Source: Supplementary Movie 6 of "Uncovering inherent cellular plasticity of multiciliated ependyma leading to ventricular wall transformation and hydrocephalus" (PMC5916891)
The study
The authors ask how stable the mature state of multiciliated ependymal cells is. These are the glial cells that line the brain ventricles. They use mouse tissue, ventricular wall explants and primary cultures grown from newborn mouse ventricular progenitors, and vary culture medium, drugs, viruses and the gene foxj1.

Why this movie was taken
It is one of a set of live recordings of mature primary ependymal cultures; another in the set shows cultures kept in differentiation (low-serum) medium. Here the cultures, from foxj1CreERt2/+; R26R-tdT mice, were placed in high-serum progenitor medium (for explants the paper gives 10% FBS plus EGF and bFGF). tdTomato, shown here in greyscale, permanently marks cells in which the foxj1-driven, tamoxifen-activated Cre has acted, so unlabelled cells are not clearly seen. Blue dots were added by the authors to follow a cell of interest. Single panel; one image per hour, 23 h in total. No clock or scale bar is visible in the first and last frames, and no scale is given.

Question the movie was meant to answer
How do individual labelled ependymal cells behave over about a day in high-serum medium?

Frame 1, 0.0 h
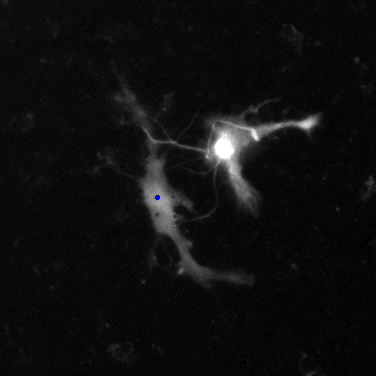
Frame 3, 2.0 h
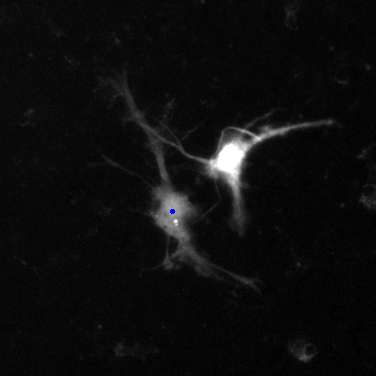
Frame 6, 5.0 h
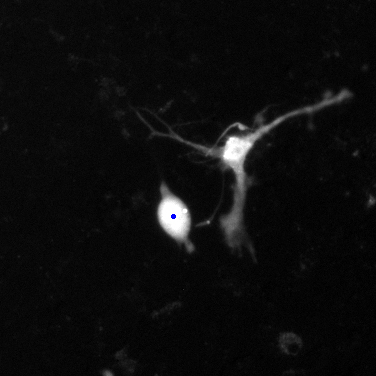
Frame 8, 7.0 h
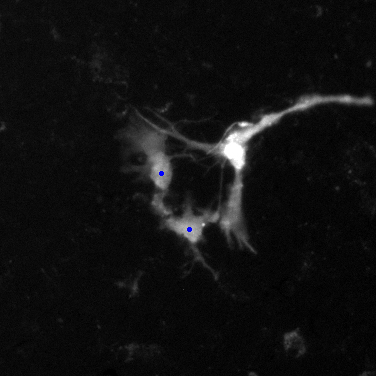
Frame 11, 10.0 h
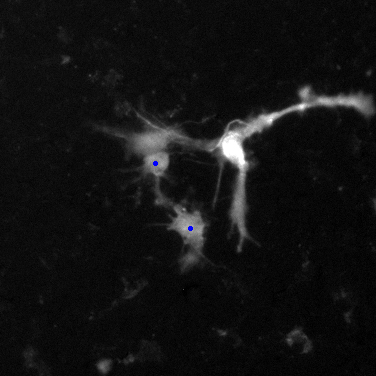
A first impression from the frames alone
A foxj1-lineage cell with long arms rounds, divides across its long axis, and its daughters spread along the mother's old axis. Seen: the cell still has long arms at 4 h, is a smooth almond at 5 h, is two labelled cells at 6 h, and both are spread by 7 h. The upper daughter spreads where a faint thread marked the lost arm. Known: multiciliated ependymal cells are regarded as postmitotic, and retraction fibres can guide respreading in other cultured cells. Inference: either a mature cell re-entered the cycle, or an incompletely matured Foxj1-positive cell never left it. The tdTomato label alone cannot separate these. Daughters that return to the mother's arm path might inherit her adhesion layout.

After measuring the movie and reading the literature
A former ciliated brain-lining cell divides in two
In one filmed division, a branched cell from a brain-lining culture pulls in its arms and splits in two, and its upper daughter spreads back over where the mother's upper arm lay; the authors filmed it to show the division, and such respreading is already known from other cultured cells.

What could not be tested comes first. No cilia, Foxj1 or cycle marker exists for this cell, and no adhesion was labelled or cut. So a mature start and the mechanism of respreading are inferences. Respreading was measured in one division.

The division itself is real, and is what the movie was made to show. A labelled cell with long arms at 4 h is a smooth almond at 5 h, two bodies at 6 h and two spread cells at 7 h.

The mother does not become a ball. At 5 h she keeps two tapered ends, with her long axis 21-22 degrees from vertical; the daughters separate at 25-34 degrees in frames 7-10. The earlier soma axis was unstable, 0-45 degrees, so the alignment is with the almond, not with a fixed interphase axis.

Do the daughters return to the mother's arms? I compared area newly occupied at 6 h with area her arms had covered at 3-4 h, masked the bright neighbour, and rotated the arm map as a null. The upper half beat every rotation in 12 of 12 settings; the lower half in 5 of 12. More than half of the old arm area was not refilled. A thread above the mother can be shown for only 10-15 pixels, and the neighbour's process at the end of the old arm is a rival guide.

Across the movies, two of three divisions followed the mother's axis. In Movie 3 the mother lay at 52 degrees and the dots at 57-65 degrees at first, turning to 74-86 later. In Movie 5, an unmarked cell with an arm axis of 70-77 degrees divided off that axis, by about 53 degrees at frame 30 and 87 at frame 31. Its two bodies later appear to rejoin, which may be overlap. Low-serum Movie 4 showed no division in the sampled frames.

On identity, the first reader is right that the label alone is not proof. The Methods describe labelling after full differentiation in the matching culture experiment, and nearly all untreated labelled cells were multiciliated and Foxj1-positive. Re-entry is the better explanation for this cell, but a rare unciliated labelled cell is not excluded.

The division is in the source paper; I found no axis or footprint analysis in what I read, and Supplementary Fig. 9a was not opened as an image. Footprint respreading is established in other cultured cells (PMC7614879). What is left is one example, firm for one daughter, of a known rule. The score is low.

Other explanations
1. The divider was a labelled cell that never matured, about 15%. For: a few per cent of untreated labelled cells lack multicilia (Fig. 7c); the cell is already branched in frame 1. Against: the paper reports no divisions or EdU in labelled cells in control wholemounts.
2. The upper daughter follows the bright neighbour's process rather than old adhesions, about 25%. For: its lamella reaches that process in frames 7-8. Against: overlap holds within 55 px of the mother with the neighbour masked.
3. Overlap simply follows from two daughters moving to opposite poles of a still-elongated cell, about 25%. For: polar outgrowth must land near former polar arms. Against: no rotation of 15 deg or more matches the upper overlap, but this cannot separate adhesion memory from a shared axis.
4. Two overlapping cells or a cell crawling in: under 2%. One body in frame 6, two in frame 7, nothing else near.
5. Death or blebbing: under 1%; both daughters stay spread and active to frame 24.

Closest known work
Nearest opened: PMC7614879 (passages): retraction fibres give a memory of interphase shape and MCF10A daughters take up the mother's footprint, citing earlier HeLa work. Same rule, with many cells and perturbations. Left as new here: one example in a foxj1-lineage ependymal culture, firm for one daughter only.
PMC5916891 (source; opened): same movie and the division claim; no axis or footprint analysis in what I read.
PMC7619237 (opened, passages): elongated endothelial and other mesenchymal-like cells round incompletely; 2D-cultured endothelial cells round. Our cell mostly rounds; Movie 5's mother keeps an arm stub.
PMC7521479 (opened, passages): division along the interphase axis, with spindle movement apparently independent of retraction fibres; a caution on mechanism.
PMC11049274 (opened, passages): consensus that brain ependyma lacks mitotic capacity, but mitotic ependymal cells in culture after neuraminidase; different trigger.
Not opened, abstract only: PMC4910015 (adhesion geometry and edge retraction set spindle axis); PMC4872764 (mitotic long axis predicts division axis in 3D); PMC5290330 (neuroepithelial cells retract and regrow the basal process).

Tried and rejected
Lower-daughter respreading: beats the null in only 5 of 12 settings. Tracing the thread along the whole arm path: lost in noise. Stable interphase soma axis: 0-45 deg, not stable. A general long-axis rule: 2 of 3 divisions, Movie 5 against. In Movie 3 the dots later turned to 74-86 deg, away from the 52-deg mother axis. In Movie 5 the angle off the arm axis depends on frame: about 53 deg from frame 30 peaks, about 87 deg from frame 31 peaks. First Movie 5 script crashed, repeated. Movie 2 viewed in 6-frame steps, too crowded. Movie 4 viewed every 4th frame, so a one-hour rounding could be missed. Movies 1 and 7 not opened. Footprint test not run on Movies 3 and 5.

